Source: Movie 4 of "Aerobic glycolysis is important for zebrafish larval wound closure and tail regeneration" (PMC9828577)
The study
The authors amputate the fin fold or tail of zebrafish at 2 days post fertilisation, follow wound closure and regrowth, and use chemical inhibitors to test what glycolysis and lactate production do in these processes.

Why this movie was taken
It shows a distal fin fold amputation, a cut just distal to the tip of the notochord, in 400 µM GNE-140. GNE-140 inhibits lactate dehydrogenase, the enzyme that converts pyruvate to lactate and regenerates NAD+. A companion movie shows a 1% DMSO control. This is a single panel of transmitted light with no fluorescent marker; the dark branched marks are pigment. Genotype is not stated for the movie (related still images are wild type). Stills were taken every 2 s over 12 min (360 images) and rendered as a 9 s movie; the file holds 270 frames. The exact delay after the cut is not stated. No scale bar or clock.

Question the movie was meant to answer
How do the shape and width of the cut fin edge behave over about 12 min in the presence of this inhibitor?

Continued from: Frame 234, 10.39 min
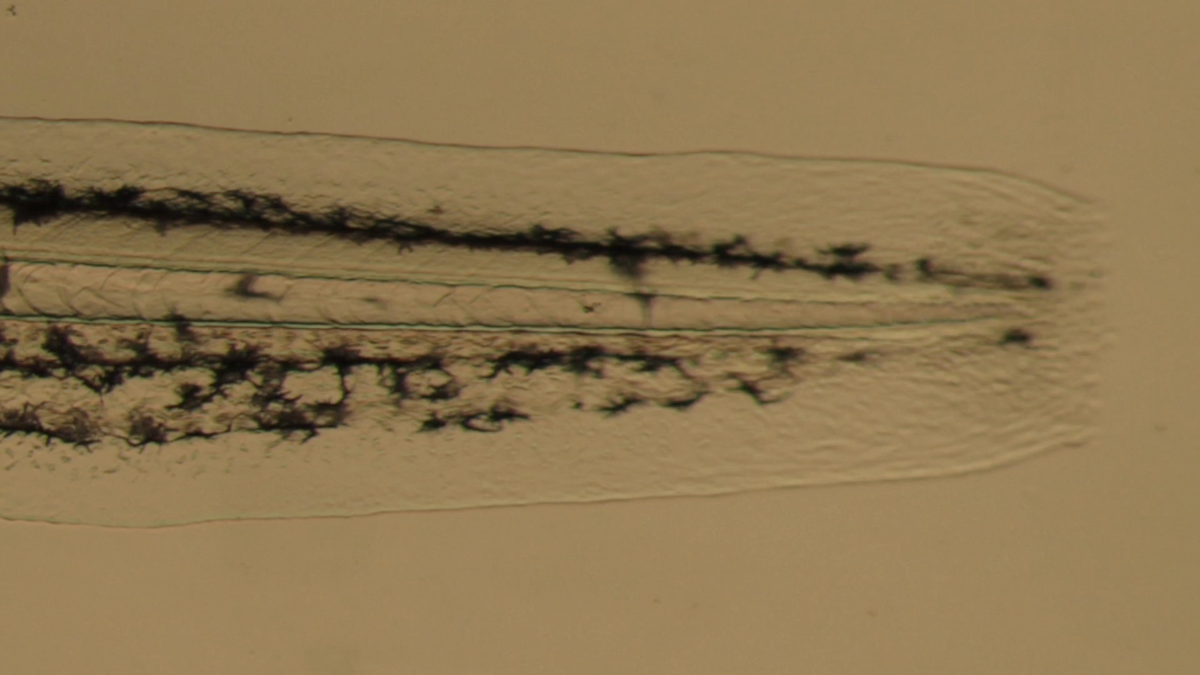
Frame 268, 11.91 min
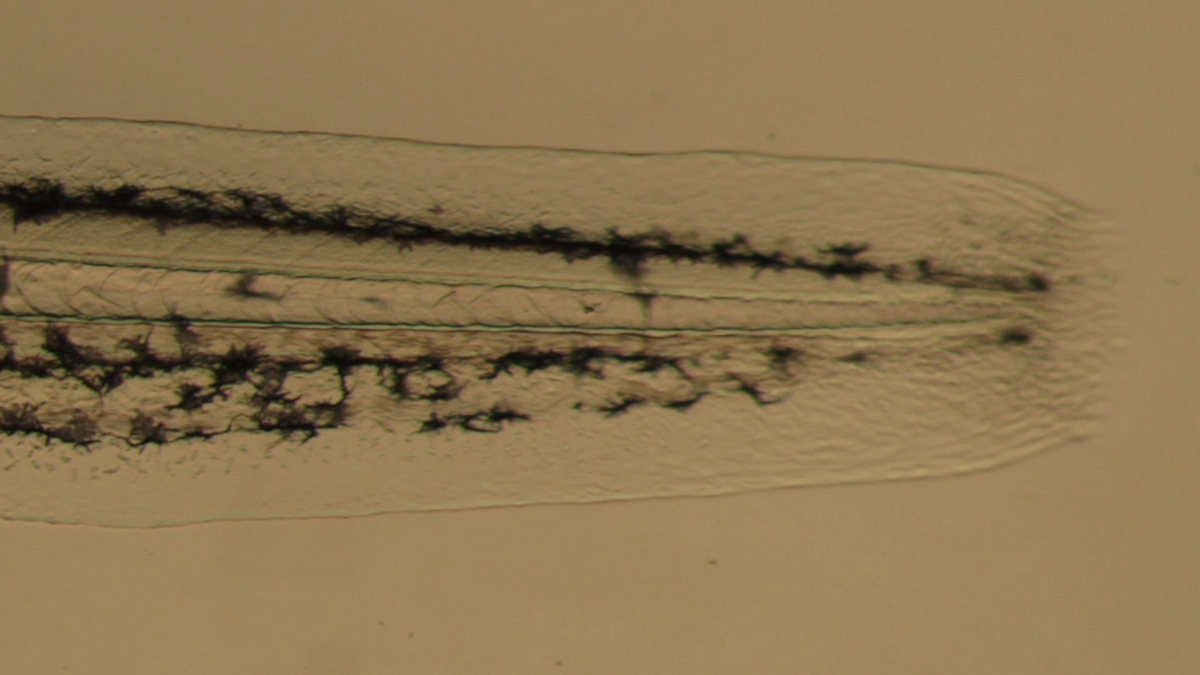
The epidermis at the cut contracts further under GNE-140, then nearly levels off as the movie ends. The dorsal and ventral corners come roughly another 7% closer, mostly through the dorsal margin turning further inward, while the fold at mid-tail keeps its width. Most of this falls before about 11.1 min; over the last 50 seconds the corners approach by only 1-2%, against about 5% in the 50 seconds before. The two distal melanophores come about 6% closer across the fin axis over the whole stretch, so the pull still reaches the tissue just inside the rim.

Faint rim tissue extends further beyond these melanophores, carrying the outer pigment speck with it, and lengthwise ridges converge on the darker, mottled stump. Sheets gathered by actomyosin tension would probably pleat and bulge distally like this, though basal cell migration or an uncurling rim remains possible.

Over the whole movie the wound has narrowed by nearly 30%, most of it after the first five minutes, yet it stays broad. LDH inhibition has not abolished contraction here. The late slowing may be mechanical resistance of the packed stump, or tension running down. Changing vessel contents indicate that blood still flows.

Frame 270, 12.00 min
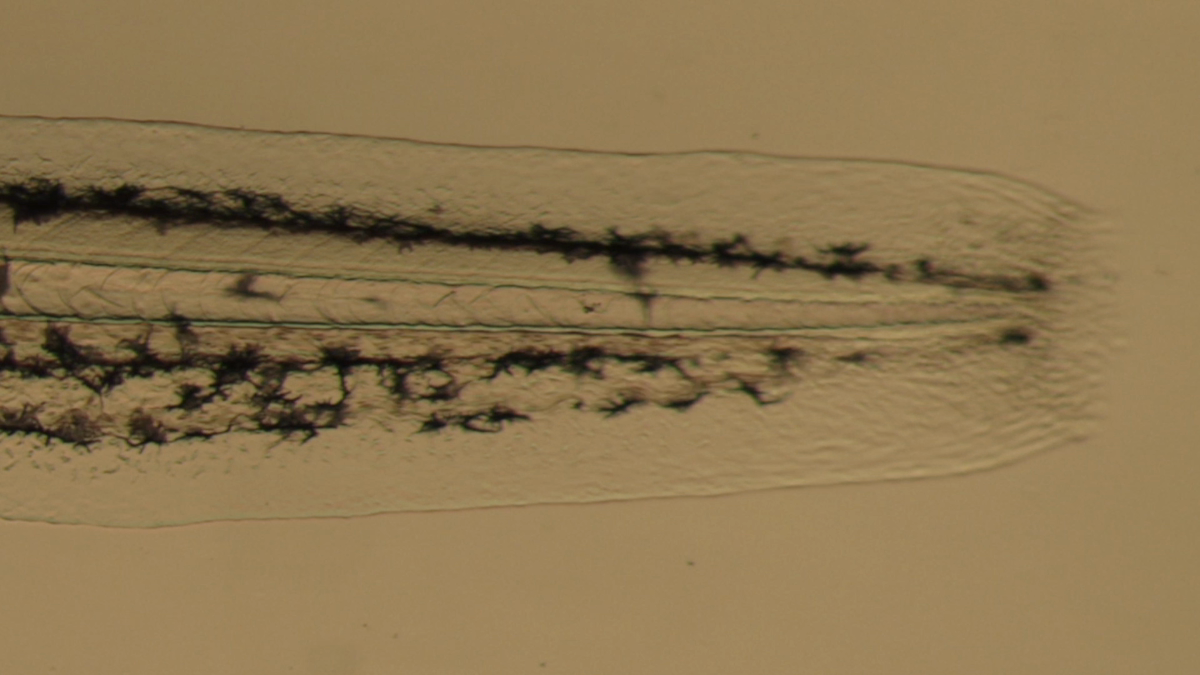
The circulation is again the only thing that changes over these last five seconds. In the axial vessel just beneath the notochord, lengthwise streaks break up into separate dark specks, probably individual blood cells, and then smear back into streaks. Darker cells also show briefly among the deeper ventral melanophores, where the caudal vein probably runs. The melanophores and muscle boundaries alongside stay in place and about equally sharp, so refocusing is a poor explanation. The heartbeat probably slows the cells long enough to resolve them and then drives them on, though this sampling gives neither rate nor direction.

The epidermis at the cut does not measurably move: the corners, inward-bent margins, converging ridges and two distal melanophores hold their positions. At the recent pace, well under 1% narrowing would be expected, so contraction need not have stopped. The movie ends with flow persisting and a tapered but still open stump under GNE-140.

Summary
The larval fin fold is two epidermal sheets stiffened by actinotrichia. In larval fins generally, osmotic and damage signals set off basal cell migration and actomyosin contraction that draw a cut closed. LDH inhibition tests whether this needs NAD+ regenerated for glycolysis. Here the wound began straight and nearly square. It showed no contraction at 1.5 min and had narrowed only 3-4% by 4.2 min, near measurement error. From about 5 min contraction became convincing, and it ran at a fairly steady 3.5-4% of the starting width per minute until about 11 min, then nearly levelled off. Both fin margins bent inward just before the wound, the rim extended distally, ridges converged, and from about 4-5 min the two distal melanophores drew together. The mid-tail fold kept nearly its full width, so the deformation was local. Actomyosin tension probably drove it, but no marker shows this. Changing vessel contents indicate that blood kept flowing.

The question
The movie answers the descriptive question clearly. Under the stated GNE-140 treatment, the cut edge changes from a broad, square end (0.00 min) to a tapered but open stump (12.00 min), narrowing by nearly 30%. The 4.19 min frame shows how little happens early; 8.43 and 9.95 min show the inward-bent margins and continuing contraction. The late rim is faint, so exact widths are uncertain. The companion 1% DMSO larva narrows sooner: about 6% by 1.5 min, 17% by 3 min and 30% by 5.4 min, when this larva had lost only about 6%, and its end is domed by about 8 min. The untreated larva is also domed by 5-7 min. Contraction here is therefore not abolished but looks delayed and less complete. With one larva per movie, unknown delays after cutting, cuts of different shape and no proof that LDH was inhibited, the difference cannot be assigned to LDH from these movies alone.

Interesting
1. Contraction speeds up after a slow start. In 2-day fin folds, actin and myosin gather at the edge by 5 min and form a complete cable by 8 min after the cut, before the main contraction (PMC3527495), and the untreated larva also changes little in its first 1.5 min, so some lag is normal. The excess lag here could be slower cable assembly, delayed ATP supply or an earlier start of filming. The acceleration is fairly certain; its cause is a guess. Imaging from a known cut time with myosin and ATP reporters, with and without mitochondrial inhibition, would test this.

2. Rim tissue extends beyond the distal melanophores as the wound narrows, from about 3-5 min on; its distance from the ventral one roughly doubles, and a pigment speck travels outward with it. Gathered tissue may be squeezed distally, basal cells may migrate toward the wound, or a curled rim may unfold. I am fairly confident of the extension, not of its mechanism. Membrane-labelled epidermis imaged in three dimensions would separate these.

3. The stump darkens and becomes mottled, mainly after about 7 min, as the distal melanophores approach each other, by about a fifth between 3 and 12 min. Tension may be reaching inner tissue and packing or pleating cells; the DMSO stump darkens in the same way but earlier. The approach is well supported, because pigment spacing nearer the trunk stays constant; local focus may add to the darkening. Tracked nuclei, tissue thickness and laser cuts at the rim, checking for recoil, would test it.

